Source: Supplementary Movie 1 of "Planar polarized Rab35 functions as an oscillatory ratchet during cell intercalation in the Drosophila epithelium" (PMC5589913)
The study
The authors ask how membrane trafficking, in particular Rab family small GTPases, contributes to cell shape change and cell rearrangement in the epithelium of the early Drosophila embryo. They use live imaging, gene knockdown, drug injection and automated tracking of cell outlines.

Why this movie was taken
It is part of the basic description of Rab35 in embryos with no drug or knockdown described. The embryo expresses a YFP:Rab35 transgene and is filmed during germband extension, when epithelial cells exchange neighbours and the tissue lengthens along the anterior-posterior axis. Single greyscale panel; brighter means more YFP:Rab35. There is no separate membrane marker. Live spinning disk confocal, 63x objective, one image per second for 10.0 min. Anterior is left, dorsal is up, so roughly vertical cell borders separate anterior-posterior neighbours and roughly horizontal ones separate dorsal-ventral neighbours. No clock or scale bar is visible in the frames supplied; the file has 600 frames.

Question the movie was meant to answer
Where in these cells is YFP:Rab35 found, and does its distribution change over time?

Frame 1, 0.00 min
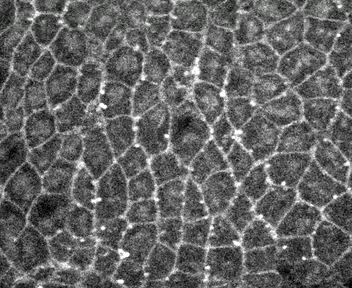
The germband epithelium is a single sheet of cells held together by apical adherens junctions, and it lengthens the embryo by exchanging neighbours. From other work, myosin II is enriched on the borders between anterior-posterior neighbours. These borders shorten to a point, and new borders then grow out along the anterior-posterior axis. A border that shortens must also shed or relocate membrane, which is where trafficking could matter. Rab35 switches between an inactive GDP-bound form and a GTP-bound form that docks on membranes; in other cells it works at the plasma membrane and on endosomes. The movie asks where it sits here, and whether those sites are stable or transient.

At this moment YFP:Rab35 outlines nearly every cell, so a pool lies at or close to the plasma membrane, with a weaker, grainy pool in the cytoplasm. On top of this, Rab35 is concentrated in compact puncta and a few larger clusters, most of them touching a border or a vertex. Many lie on roughly vertical, anterior-posterior borders, while most horizontal ones look smoother, which hints at planar polarity, though I have not counted them. Without a separate membrane marker, the puncta could be endosomes, surface infoldings or locally folded membrane. The mixed polygon shapes and short borders fit a rearranging tissue, but one frame cannot show which borders are shrinking.

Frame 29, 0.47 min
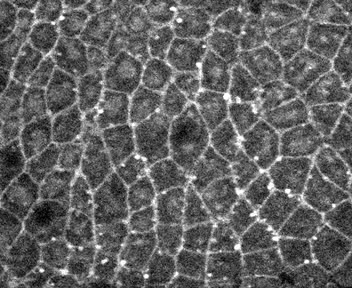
Rab35 is turning over in its bright compartments within tens of seconds, while the fainter pool outlining the cells stays in place. In the middle of the tissue, one punctum beside an anterior-posterior border holds for about 15 to 20 s, then fades and is gone by 0.47 min. Just dorsal to it, a large many-lobed cluster along another such border disperses, leaving one bright punctum at its dorsal end, while close by a new group builds up around a single spot. A bright vertex punctum persists throughout, so lifetimes differ.

Neighbouring gains, losses and persistence argue against bleaching or a uniform focus shift, though single spots could still leave the optical plane. Probably Rab35 is recruited to membrane at the cell surface, then released as it returns to its GDP-bound form, or the compartment itself shrinks or moves inward; one marker cannot separate these. No neighbour exchange is clear yet, so puncta turn over faster than cells rearrange.

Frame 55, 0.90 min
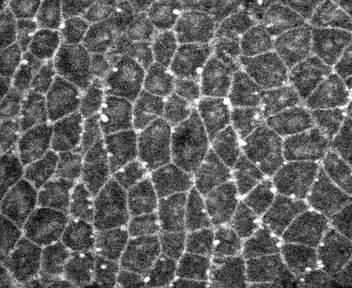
Rab35 compartments are cycling out of step with one another, building on some borders while they disperse on others in the same sheet. Along an anterior-posterior border in the anterior half of the tissue, one of a loose group of small puncta becomes a strong punctum by about 0.55 min and lasts to 0.90 min. This could be fusion, or growth of one compartment beside the others. Posteriorly, a cluster beside a cell border stays bright until about 0.62 min, briefly resembles a ring, then shrinks to a compact spot. A hollow centre would suit an infolding or vesicle with Rab35 on its membrane, but at this size the ring is only suggestive.

A nearby punctum on a roughly horizontal border holds for over 15 s, then dims, so these compartments are not exclusive to anterior-posterior borders. The adjacent vertex punctum stays bright, arguing against a general focus loss. Ventral to the large dark cell, one short anterior-posterior contact has shrunk almost to a point, so four cells nearly meet, but no new contact has grown there yet.

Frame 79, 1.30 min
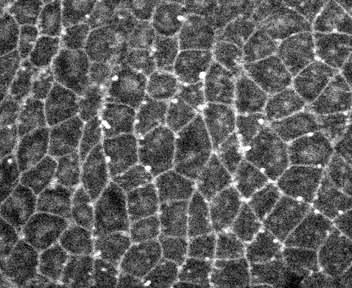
Rab35 compartments at the cell surface are growing and dispersing independently, and even a long-lived vertex compartment proves temporary. On an anterior-posterior border just posterior to the large dark cell, one punctum expands by about 1.04 to 1.17 min into a cluster projecting into the posterior neighbour, then partly shrinks. Meanwhile a strong vertex punctum dorsal to it holds until about 1.10 min, fades over the next 8 s or so, and is gone by 1.30 min. A punctum on the next border anteriorly stays bright, so general focus loss or bleaching is unlikely.

At the vertex between those two puncta, a diffuse patch appears beside the membrane at 0.97 min, breaks into spots, and is lost by 1.10 min while the vertex signal becomes compact. This could be membrane gathering into one compartment, or part of it leaving the optical plane. The projecting cluster suits infolded membrane or attached endosomes, but Rab35 alone cannot show continuity with the surface. The cluster sits on contacts that are being lost: the cell anterior to it is shortening its borders with both the large posterior cell and the cell ventral to that one. No exchange is complete yet.

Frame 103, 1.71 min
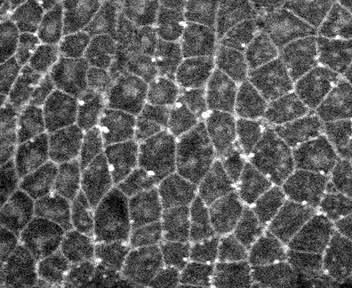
The cells around the projecting cluster are exchanging neighbours: the short anterior-posterior contact carrying it, between the anterior cell and the large posterior cell, is lost by about 1.5 min, so four cells meet at the Rab35 cluster. The cluster changes shape but persists through this collapse, among the brightest 5% or so of vertices. Hazy signal spreads beside the small cell anterior to it, where a second contact of that anterior cell is shortening. Rab35-marked membrane therefore concentrates at this shrinking contact, though one case cannot show that it drives the shortening. One border dorsally, another short contact also closes by about 1.7 min.

Elsewhere Rab35 release can be fast without such a collapse. Dorsal to the large dark cell, a strong punctum at the dorsal end of an anterior-posterior border holds until about 1.44 min, shrinks by 1.51 and is essentially gone by 1.64. The compartment at the ventral end of that border stays bright and becomes two-lobed by 1.71 min, so bleaching or general focus loss is unlikely. The border remains labelled, so the cell keeps its surface pool while a local concentration disperses.

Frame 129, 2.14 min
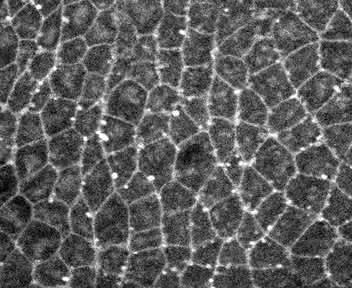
The cells at the projecting cluster now complete a neighbour exchange. The anterior cell loses its second contact there by about 1.9 min, and from about 1.95 the cells dorsal and ventral to the cluster meet along a new border, roughly along the anterior-posterior axis. The long-lived cluster stretches into a bar lying on this new contact, as spots line up along the dorsal edge of the small cell anterior to it. Rab35-rich membrane thus spans both the collapse and the first outgrowth; it could be membrane removed from the old contact, or supplied to the new one. In the posterior-dorsal cells, another anterior-posterior contact closes to a four-way vertex by about 1.9 min with only ordinary Rab35.

Elsewhere, Rab35 leaves the two-lobed compartment that outlasted its dorsal partner: it is bright at 1.77 min, shrinks by 1.86 and is a small spot by 1.92, so both ends of that border have lost their large concentrations. Rab35 meanwhile builds up around a vertex on the next border posteriorly, peaking near 1.92 min and then narrowing. Release and recruitment therefore seem to be controlled locally at each contact.

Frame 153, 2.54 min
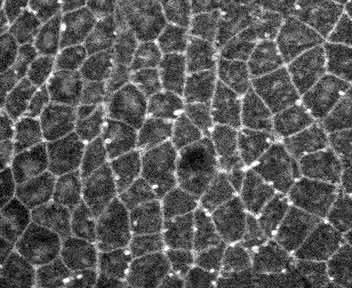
The new contact formed by the exchange is lined with Rab35-rich membrane: the long-lived cluster consolidates from a segmented row into a nearly continuous bar by 2.41 min along the border between the cells dorsal and ventral to it, while the spots at the small cell's anterior corner dim. The bar then tilts toward the dorsal edge of the large posterior cell. Merging compartments or a fold turning into the optical plane could both give this shape. Ventral to the large dark cell, a second exchange resolves: four cells had met at one point, and a new contact is clear there from about 2.2 min with little concentrated Rab35 along it. A border between the large posterior cell and its posterior neighbour looks doubled from 2.47 min, which suits a tilted or buckled contact.

Release elsewhere is quick. A large compartment on an anterior-posterior border anteriorly stays strong until 2.47 min, then shrinks to a small remnant by 2.54, and a punctum on a posterior horizontal border fades after 2.27. Ventral to the bar, one persistent punctum shows a hollow centre at 2.27 before looking solid again, modest support for Rab35 coating a vesicle or infolding.

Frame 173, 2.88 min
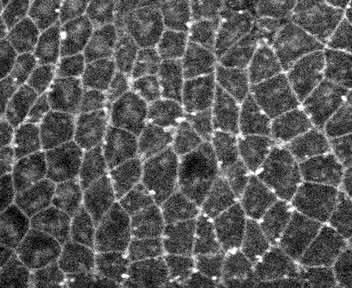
The cells beside the long-lived cluster continue to rearrange: the cell dorsal to it gains a second new contact, with the small cell, from about 2.57 min, as the anterior cell withdraws. The haze along the small cell's dorsal edge lies where this border is forming, so it is probably new membrane still tilted to the optical plane. The Rab35 bar stretches into one curved band along the large posterior cell's edge by 2.66 min and separates into two lobes from about 2.71, yet stays large and bright to 2.88. Its break-up into lobes favours several joined compartments, or a fold partly resolving, over a single vesicle. The doubled border posterior to the large cell is single again, so that doubling was temporary.

Ventral to the bar, Rab35 lining a short border becomes concentrated into a punctum at its posterior vertex, while another cluster further ventrally gets brighter. Anteriorly, several border puncta fade within roughly 10 s, whereas one strong dorsal punctum persists. Compartment lifetimes therefore still range from seconds to minutes.

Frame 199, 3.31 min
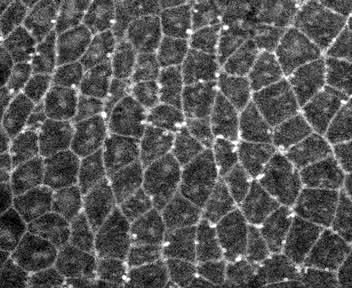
The small cell anterior to the long-lived cluster has acquired a sharp outline that includes a new neighbour: its contact with the cell dorsal to the cluster lengthens to about half a cell diameter by 3.3 min. Its hazy edges resolve into clean lines by about 3.2 min, so the haze marked a border being formed and brought into the plane, rather than only a passing tilt. The Rab35 cluster shrinks until about 3.2 min, then brightens again; by 3.31 its elongated main lobe is distinct from a smaller vertex spot. Two borders dorsally, another new contact grows past a seventh of a cell diameter near 3.2 min, where a short anterior-posterior contact had closed earlier.

Elsewhere, Rab35 builds up on a short vertical border just dorsal to the small cell's group after 3.1 min, as a stack of spots around the vertex. The ventral cluster that had brightened dwindles into smaller puncta by about 3.03, and a strong punctum on a dorsal border far anteriorly is lost at about the same time.

The large cell's dark interior fills in with grainy signal by 3.24 min, so the darkness was temporary; probably its apical surface or a Rab35-free organelle changed depth.

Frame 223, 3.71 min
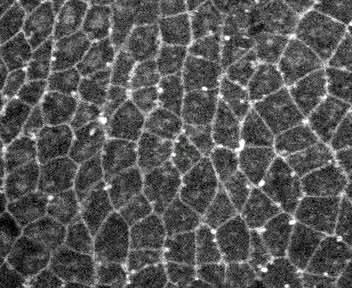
Rab35 is leaving two long-lived compartments while another forms away from cell contacts. The cluster along the large posterior cell stays elongated until about 3.65 min, then becomes one compact punctum and loses its smaller vertex spot by 3.71. On the short vertical border dorsal to it, the stack of spots consolidates, while its neighbour on the adjoining horizontal border is lost after 3.65. Local release, fusion or resolution of a surface fold could each explain this.

Anteriorly, Rab35 appears inside a cell after about 3.5 min as a body distinctly separate from its outline, beside a persistent vertex cluster. That suits an endosome or apical infolding, but I cannot trace it back to the border.

Dorsal cells move ventrally further than ventral ones while anterior and posterior cells move apart: the tissue lengthens along the anterior-posterior axis by about 3.5% per minute and narrows by 2 to 3%, as a converging and extending germband should. The contacts gained in the earlier exchanges have been kept, so those exchanges have not reversed. Single compartments can form and disperse within one exchange, but this long-lived cluster has lasted through an entire one.

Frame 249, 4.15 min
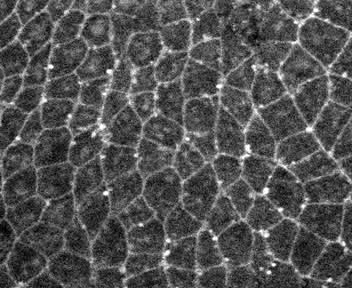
Rab35 divides within some persistent compartments while other cell contacts gain or release it. On the short vertical border dorsal to the small cell, the bright body separates by about 3.93 min into a lobe on the border and a spot at the vertex, and both are still bright at 4.15. As with the earlier bar, this suits several joined compartments or a fold partly resolving.

More dorsally, a punctum builds at an anterior-posterior border from about 3.86 min and persists, while a nearby one on a horizontal border fades after 4.00. Anteriorly, the body inside the cell dims as the adjacent cluster becomes more fragmented. Whether their Rab35 was released or their membrane changed depth is unclear.

In the posterior half, four cells meet at one point dorsal to a persistent bright vertex. This is the midpoint of an exchange: the anterior-posterior contact there closed at about 1.9 min, and the new one is only about a tenth of a cell diameter long. Little Rab35 concentrates there, unlike at the earlier exchange beside the long-lived cluster. Just anterior to it, another anterior-posterior contact closes at about 4.0 min. Large compartments are therefore not needed at every collapsing contact.

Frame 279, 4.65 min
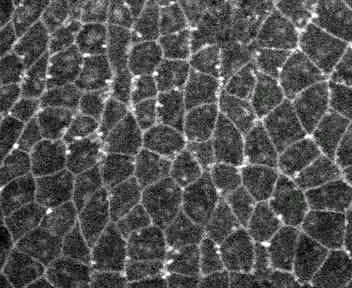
The cell cluster that exchanged neighbours around 2 min now loses its Rab35 compartment, while other exchanges progress. The last punctum of the long-lived cluster, at the ventral end of the large dark posterior cell's anterior border, is stable until about 4.31 min, shrinks from 4.40 and is gone by 4.65. That border keeps its outline and about the same length, so this dispersal comes more than 2 min after the old contact collapsed, once the new one is a third of a cell diameter long. A more ventral punctum on the same cell remains, so release is controlled locally. A cluster on the next vertical border anteriorly dims after 4.57, while a vertex punctum dorsal to the dark cell persists.

In the posterior-dorsal cells, the four-way vertex opens into a new contact. Near the dark cell's dorsal edge, a small irregular patch, briefly ring-like at 4.57, becomes compact by 4.65, which suits gathering membrane or a changing fold. Farther anterior and dorsal, Rab35 builds up in several puncta along neighbouring vertical borders from about 4.40. Around this time anterior-posterior borders carry roughly 1.5 to 2 times as many puncta per unit length as horizontal ones.

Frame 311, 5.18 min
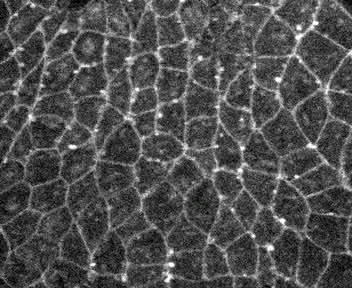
The anterior cells are losing Rab35 from many contacts at once, more nearly in step than before. On a stretch of anterior-posterior borders alongside the large triangular anterior cell, a chain of puncta thins to a nearly clean outline by about 5.1 min, and several isolated anterior puncta also go. One on a horizontal border persists, as do puncta in posterior and ventral cells, so bleaching or a whole-field focus loss is unlikely. A regional change in depth could still contribute.

Timing still differs between neighbours. Just dorsal to these cells, one punctum fades after 4.83 min, while another on the same line of contacts stays strong until 5.10, then shrinks. At the triangular cell's dorsal vertex, Rab35 forms a lumpy cluster by 5.00 min, then dims. A short anterior-posterior contact there has just collapsed and several cells now meet at that vertex, so this is probably membrane handled during shortening; no new contact has clearly grown out yet. In the posterior-dorsal cells, by contrast, two new contacts are lengthening where four-way vertices had been, so exchanges there have resolved.

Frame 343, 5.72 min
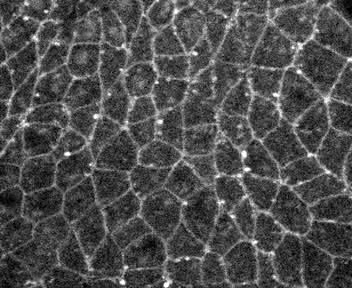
Some Rab35 compartments may now be leaving the cell surface rather than simply dissolving there. In the posterior-dorsal cells, a punctum touching an anterior-posterior border at 5.45 min separates from it over the next 15 s or so, moving into the anterior cell and dimming. This suits an endosome moving inward or an infolding extending from the border; a compartment tilting or shifting in depth could look similar, since one plane cannot show whether it stays connected.

Neighbouring contacts behave differently. Ventrally, a vertex compartment that first appeared near 5.0 min enlarges until 5.72, while a strong punctum on the next border posteriorly stays almost unchanged. In the ventral-posterior cells, a large long-lived compartment draws out into a short bar by 5.64, then is almost gone by 5.72, so gradual persistence can end in release within seconds.

Anteriorly, Rab35 builds into a new punctum on an anterior-posterior border from about 5.54 min, so those cells have not stopped recruiting it after their earlier losses. Exchanges continue: one posterior contact lost earlier remains a four-way vertex, and two anterior contacts have shrunk almost to points.

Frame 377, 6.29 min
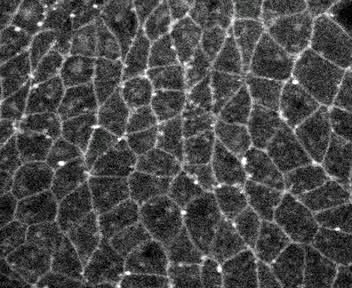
Rab35 compartments fluctuate without being lost, while others go abruptly. In the posterior-middle cells, a large compartment at the dorsal end of an anterior-posterior border dims modestly by about 6.0 min, then brightens and enlarges by 6.19, never disappearing; a fluctuating membrane load or a small change in depth would do this. In the posterior-dorsal cells, a strong punctum that had been stable for about a minute is gone between about 6.1 and 6.2 min.

At the dorsal-posterior edge of the round anterior cell, Rab35 builds from a modest vertex signal into a curved band by 6.00 min, spreads along the dorsal edge by 6.10, then mostly disperses by 6.29. A surface infolding forming and resolving along the contact would fit. Just ventrally, a strong border punctum is lost after 6.10, yet one farther anterior, on a horizontal border, persists throughout, so release stays local.

More posteriorly, several cells appear to meet in a rosette-like vertex with little concentrated Rab35 that does not visibly resolve. Elsewhere two pairs of anterior-posterior neighbours, one posterior and one in the middle, have parted or nearly parted without yet opening a new contact, so the collapsed state can last a minute or more.

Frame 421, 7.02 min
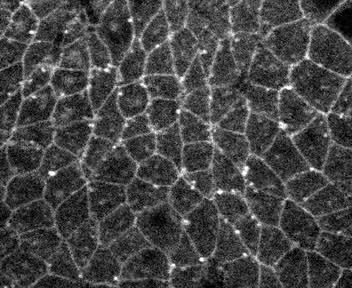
Rab35 is building up and spreading at the two ends of one anterior-posterior border in the posterior-dorsal cells. The dorsal vertex punctum is compact until about 6.54 min, dims, then is drawn out along the adjoining horizontal border by 7.02. The ventral end brightens briefly, thins by 6.66, and becomes a large cluster by 7.02. At 6.91 a thin line runs from it beside the posterior cell's border, probably a tubular infolding or tilted contact. The border itself hardly shortens, so this recruitment does not need visible contraction.

Just anteriorly, the rosette-like vertex noted earlier loses its outline after 6.54 min and becomes a dark gap, with the neighbouring triangular cell's tip rounding off. The apical surfaces have probably dipped there, leaving the plane above the cells, so that vertex can no longer be followed as a possible exchange.

In the middle of the tissue a short contact closes after about 6.3 min and five cells meet in a rosette, with bright Rab35 spots beside the vertex. Anteriorly, Rab35 gathers on a horizontal border from about 6.66 min, while a strong vertex pair more ventrally fades. A multi-lobed compartment on a posterior-middle border, present since about 5.1 min, persists.

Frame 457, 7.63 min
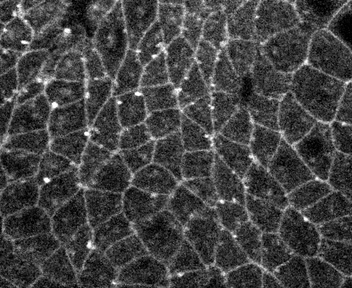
New contacts now open where cells had met at four-way vertices. In the posterior cells, an anterior-posterior contact lost earlier is replaced by a new border from about 7.2 min, and an anterior vertex opens from about 7.4; each exchange waited about two minutes or more between collapse and outgrowth. Neither carries a large Rab35 compartment, so exchange can resolve without one.

Rab35 is also leaving a persistent compartment while other contacts recruit it. The multi-lobed cluster in the posterior-middle cells, present for over two minutes, is compact at 7.42 min and only a faint remnant by 7.63. In the posterior-dorsal cells, Rab35 disperses from both ends of the border described last: first the dorsal end, then the ventral cluster after about 7.3 min. The contact stays outlined and does not obviously shorten.

Anteriorly, Rab35 builds to a strong, round vertex punctum by 7.32 min, while puncta on a horizontal border nearby are lost by 7.22. At the round cell, one border punctum dims and returns by 7.53, suggesting re-recruitment or a depth change. Farther ventrally, small spots become a compact cluster on an anterior-posterior border. The posterior-dorsal gap widens, probably as the apical surfaces sink further.

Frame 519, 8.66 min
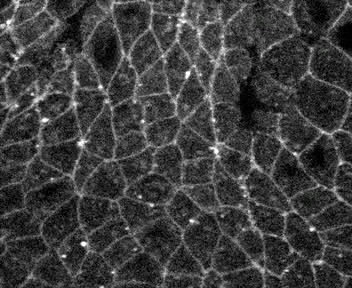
Contacts between anterior-posterior neighbours are recruiting Rab35 in series along several cells, then releasing it. Puncta line the continuous file of vertical borders just anterior to the dark gap, most clearly at 7.98 to 8.31 min. By 8.66 the file is smoother, except at its ventral vertex, where Rab35 is strongly concentrated as a short contact closes and four cells come together. In other work such linked borders carry myosin cables and drive intercalation (PMC4915814); I cannot see myosin here.

Horizontal contacts also recruit it: at the round cell's ventral edge, Rab35 forms a strong punctum by 8.14 that fades after 8.31. Anteriorly, a border punctum present at 7.98 and 8.14 is gone by 8.31, whereas one on the small flattened cell lasts throughout, so lifetimes still differ widely.

Exchange continues: in the middle and anterior cells, three collapsed vertices now have new contacts running roughly along the anterior-posterior axis, each growing to about a fifth of a cell diameter or more.

The gap widens until about 8.4 to 8.5 min, then lengthens dorsally and narrows, while adjacent outlines are lost. The cells are probably sinking into a groove or fold, not parting.

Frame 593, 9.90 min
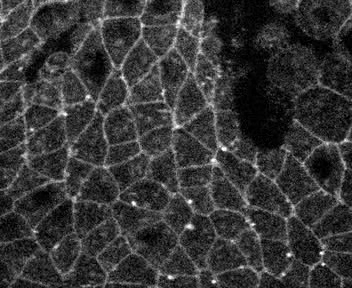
The contacts keep releasing and recruiting Rab35 to the end, with no shift to a stable pattern. In the anterior cells, a strong star-shaped vertex compartment holds until 8.86 min, then breaks into a small, ragged remnant by 9.08. Just dorsally, Rab35 builds at a vertex from 9.08, becomes two-lobed and lasts to 9.90. Farther ventrally, one punctum fragments into a row, consolidates by 9.48 and is nearly gone by 9.90. Joined compartments or a fold re-forming would both fit.

In the middle, a file of vertical borders meets several others at a rosette-like vertex with modest Rab35. A short contact was lost there earlier, and no new one grows out. In the ventral cells another exchange does resolve: where two anterior-posterior neighbours had parted by about 8.5 min, a short new contact opens by about 9.6 min with only weak Rab35.

The posterior-dorsal gap, which had narrowed, now opens rapidly, and the cells beside it lose outlines and show blurred, domed profiles. Their apices are probably curving away into a deepening fold. A smaller anterior gap contains two Rab35-lined rings from about 9.1 min, probably domed cell tips cut across; large infoldings are possible.

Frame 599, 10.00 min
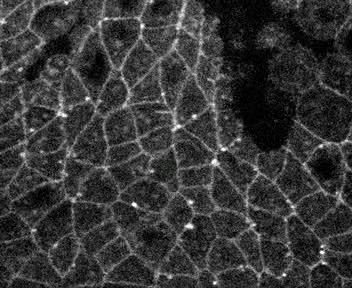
The cells are still recruiting and releasing Rab35 within seconds as the movie ends. Beside the rosette-like vertex in the middle, a punctum appears on an oblique border by about 9.95 min and is bright by 10.00. It lies where an earlier punctum had dispersed about 15 s before, so one site can be used again, unless a compartment moved out of and back into the plane. Two ventral puncta meanwhile fade at different times, one by about 9.95 and a more posterior one by about 9.98. The two-lobed anterior vertex compartment and several other puncta persist, so release remains local. The rosette does not resolve.

Over ten minutes, Rab35 keeps a pool outlining the cells, which dims evenly by about a third as bleaching would cause, plus compartments at borders and vertices that form, change shape and disperse over seconds to minutes. Short-lived surface infoldings or attached endosomes would fit both. Anterior-posterior contacts carried about twice as many bright puncta per length as horizontal ones until about 6.7 min, but not clearly more afterwards. Several neighbour exchanges were completed, one across a persistent Rab35 bar and others with little concentrated Rab35, so the movie cannot show that the compartments drive shortening.

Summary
The germband epithelium lengthens by exchanging neighbours, which in other work depends on shortening of anterior-posterior contacts. This tissue does so during the movie: it stretches by about 3.5% per minute along the anterior-posterior axis and narrows by 2 to 3%. At least eight groups of cells lose an anterior-posterior contact and gain a new one between dorsal and ventral neighbours. The clearest lies at a Rab35 cluster. Its old contacts close between about 1.4 and 1.9 min, the new contact grows from about 1.95, and the cluster becomes a bar along it by 2.41, splits into lobes from 2.71 and is gone by 4.65. Other exchanges pass through four-way vertices or rosettes lasting up to two minutes or more (1.9 to 4.1, 4.6 to 7.2 min).

The cells keep YFP:Rab35 along nearly all their outlines (0.00 to 10.00 min), and gather more of it into compartments at borders and vertices. These form and disperse out of step: some last 10 to 20 s, others minutes. Release is mostly local, although anterior cells lost many puncta together near 5.1 min. Rab35 probably cycles on and off membrane that itself folds, gathers or moves inward. From about 7 min a posterior-dorsal gap opened, narrowed after 8.5, then widened strongly by 10.00, probably as apical surfaces sank.

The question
The movie answers this well. Rab35 lies along cell outlines, in a weak grainy cytoplasmic pool, and in compartments at or beside borders and vertices (0.00, 2.14 min). The outline pool only dims evenly by about a third, as bleaching would cause, while the compartments are dynamic. Counted per border length, bright puncta are about 1.7 times denser on anterior-posterior than horizontal contacts up to 3.3 min and about 2.7 times from 3.3 to 6.7, but about equal afterwards; many others sit at vertices. Without a membrane marker or depth, infoldings cannot be told from endosomes.

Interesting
First, Rab35 gathers strongly at some collapsing contacts (1.3 to 2.5, 8.7 min) but not others (2.5, 8.3 min), and disperses from borders that do not shorten (4.31 to 4.65). Compartments may serve some steps of contraction without being present at every collapse. I am moderately sure, as compartments outside the plane would be missed. Imaging Rab35 with myosin II and a membrane marker in z-stacks, while measuring border length, would test it.

Second, some compartments look ring-like (2.27, 4.57 min), split into lobes (2.71, 3.93) or sit beside a thin line (6.91), and one separates from its border after 5.45. Open infoldings might pinch off or extend inward. Confidence is low to moderate. Extracellular dye would fill compartments still open to the outside, and electron microscopy would show their shape.

Third, cells beside the posterior-dorsal gap become domed and lose outlines by 9.90 min. A deepening fold is likely, though mitotic rounding may contribute. Deep z-stacks with membrane and chromosome markers would distinguish them.

